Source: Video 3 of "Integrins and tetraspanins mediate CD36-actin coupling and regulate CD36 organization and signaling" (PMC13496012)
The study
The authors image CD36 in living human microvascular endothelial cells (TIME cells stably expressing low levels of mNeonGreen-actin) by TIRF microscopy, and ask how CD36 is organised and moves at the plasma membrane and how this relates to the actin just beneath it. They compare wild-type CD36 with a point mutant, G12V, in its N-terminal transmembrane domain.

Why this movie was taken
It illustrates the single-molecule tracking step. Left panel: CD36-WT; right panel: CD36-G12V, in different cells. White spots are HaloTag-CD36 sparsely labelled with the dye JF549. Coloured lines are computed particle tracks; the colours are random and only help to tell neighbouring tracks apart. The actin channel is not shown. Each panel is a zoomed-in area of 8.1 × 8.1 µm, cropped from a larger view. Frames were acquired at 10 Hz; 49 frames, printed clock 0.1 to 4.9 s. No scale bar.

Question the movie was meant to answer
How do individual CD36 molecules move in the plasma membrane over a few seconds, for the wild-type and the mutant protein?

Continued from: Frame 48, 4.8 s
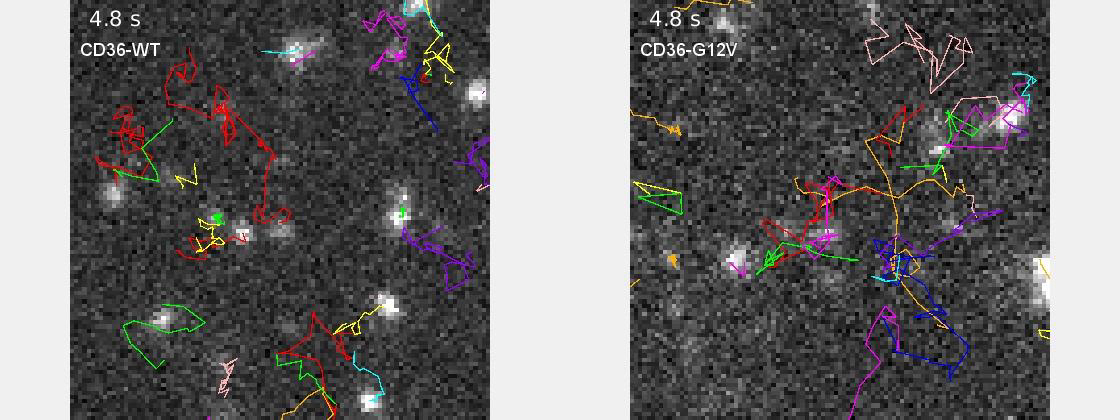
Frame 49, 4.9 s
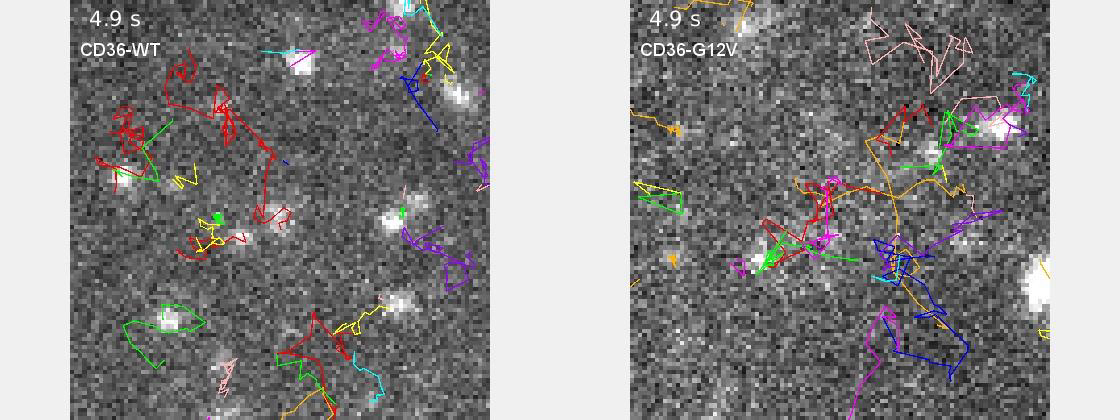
CD36 ends the recording still switching between restraint and diffusion in both cells. In the wild-type cell, the elongated signal at the dimmer stationary receptor resolves within 0.1 s into a compact copy that shifts less than 0.2 µm and a dim, broad one about 0.5 µm away. Two copies probably overlapped there and the mobile one diffused off, again favouring a passing encounter over capture. Another wild-type copy, spread out at 4.8 s, condenses within about 0.2 µm, as if briefly restrained, while a bright neighbour spreads as it moves. The bright receptor that had held near one place disappears within one frame without a new bright copy beside it, so bleaching is more likely than departure. Background rises in both cells in this last frame, probably from the light used to image actin, so faint copies are harder to judge.

In the G12V cell, one receptor steps about half a micrometre, while a brighter one shifts only about 0.3 µm. Tight knots and long excursions therefore occur in both proteins, consistent with transient restraint of a membrane-diffusing receptor. Whether actin imposes it, and whether G12V alters it, needs many tracks and the actin channel.

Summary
CD36 diffuses in the ventral membrane but is intermittently held, and in both cells its state often changes within tenths of a second. Two wild-type receptors and one dim G12V receptor stayed in place from the start. The brighter wild-type one was fixed to within about 0.05 µm until 2.3 s; a second copy joined it at 2.4–2.7 s, and by 2.8 s the site was nearly dark, with one copy about 0.3 µm away that then roamed near it until about 3.5 s. The dimmer wild-type one held for all 4.9 s, shifting about 0.2 µm after another copy reached it near 4.2 s. The dim G12V one also held to the end. A third wild-type receptor stayed within about 0.3 µm from 2.0 s until it vanished at 4.9 s.

Other copies roamed within less than 1 µm, paused, or ran 1–2 µm. G12V receptors left confined areas at about 1.6–1.8 and 3.6–3.7 s. Most encounters lasted a few tenths of a second and one wild-type stay about half a second, so chance overlap explains many of them. Tethers, clusters or actin-bounded corrals could impose the restraint; these frames cannot tell which.

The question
The movie answers this partly. Individual CD36 molecules of both types move heterogeneously: some are nearly immobile, some explore small areas, some travel over a micrometre, and many seem to switch. The 1.6, 2.8 and 3.5 s frames show tight knots and point-like tracks beside long excursions in both cells; 4.9 s shows the accumulated paths.

No wild-type–mutant difference is established. In these crops, bright signals had a signal within 0.16 µm in the next frame more often for wild type (47%) than for G12V (22%). Leaving out the longest-held sites narrows this to 34% and 22%, so a few molecules carry much of the gap. Each type is a small crop from one cell, the mutant image is noisier, and crossings, smearing and missed links make some identities uncertain. Because actin is not shown, its role is not tested here.

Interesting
First, restraint looks selective: mobile wild-type copies often pass within half a micrometre of stationary ones and leave, though one shared a slow receptor's place at 3.6–4.0 s before parting. A small tether or cluster would fit better than a broad trapping zone. Confidence is moderate. Actin co-imaging, actin disruption and blocking matrix ligands could separate the causes.

Second, the wild-type site held longest without visible drift lost its fixed signal just after a second copy joined it. The tethered copy may simply have bleached, leaving a mobile visitor, or crowding may have released it; confidence is low. At the other two held wild-type sites the resident stayed after its visitor left, which argues against crowding as a general release. Two-colour tracking of many sites could compare release rates with and without visitors.

Third, a very bright, broad G12V signal enters at the crop's edge at about 4.1 s and persists to 4.9 s, spreading to over 1 µm. It could be several labelled copies in a cluster or a vesicle near the membrane. Confidence is low because it is cut off and the display saturates. Photobleaching-step counting, with endosomal or caveolar markers in the uncropped movie, would test this.

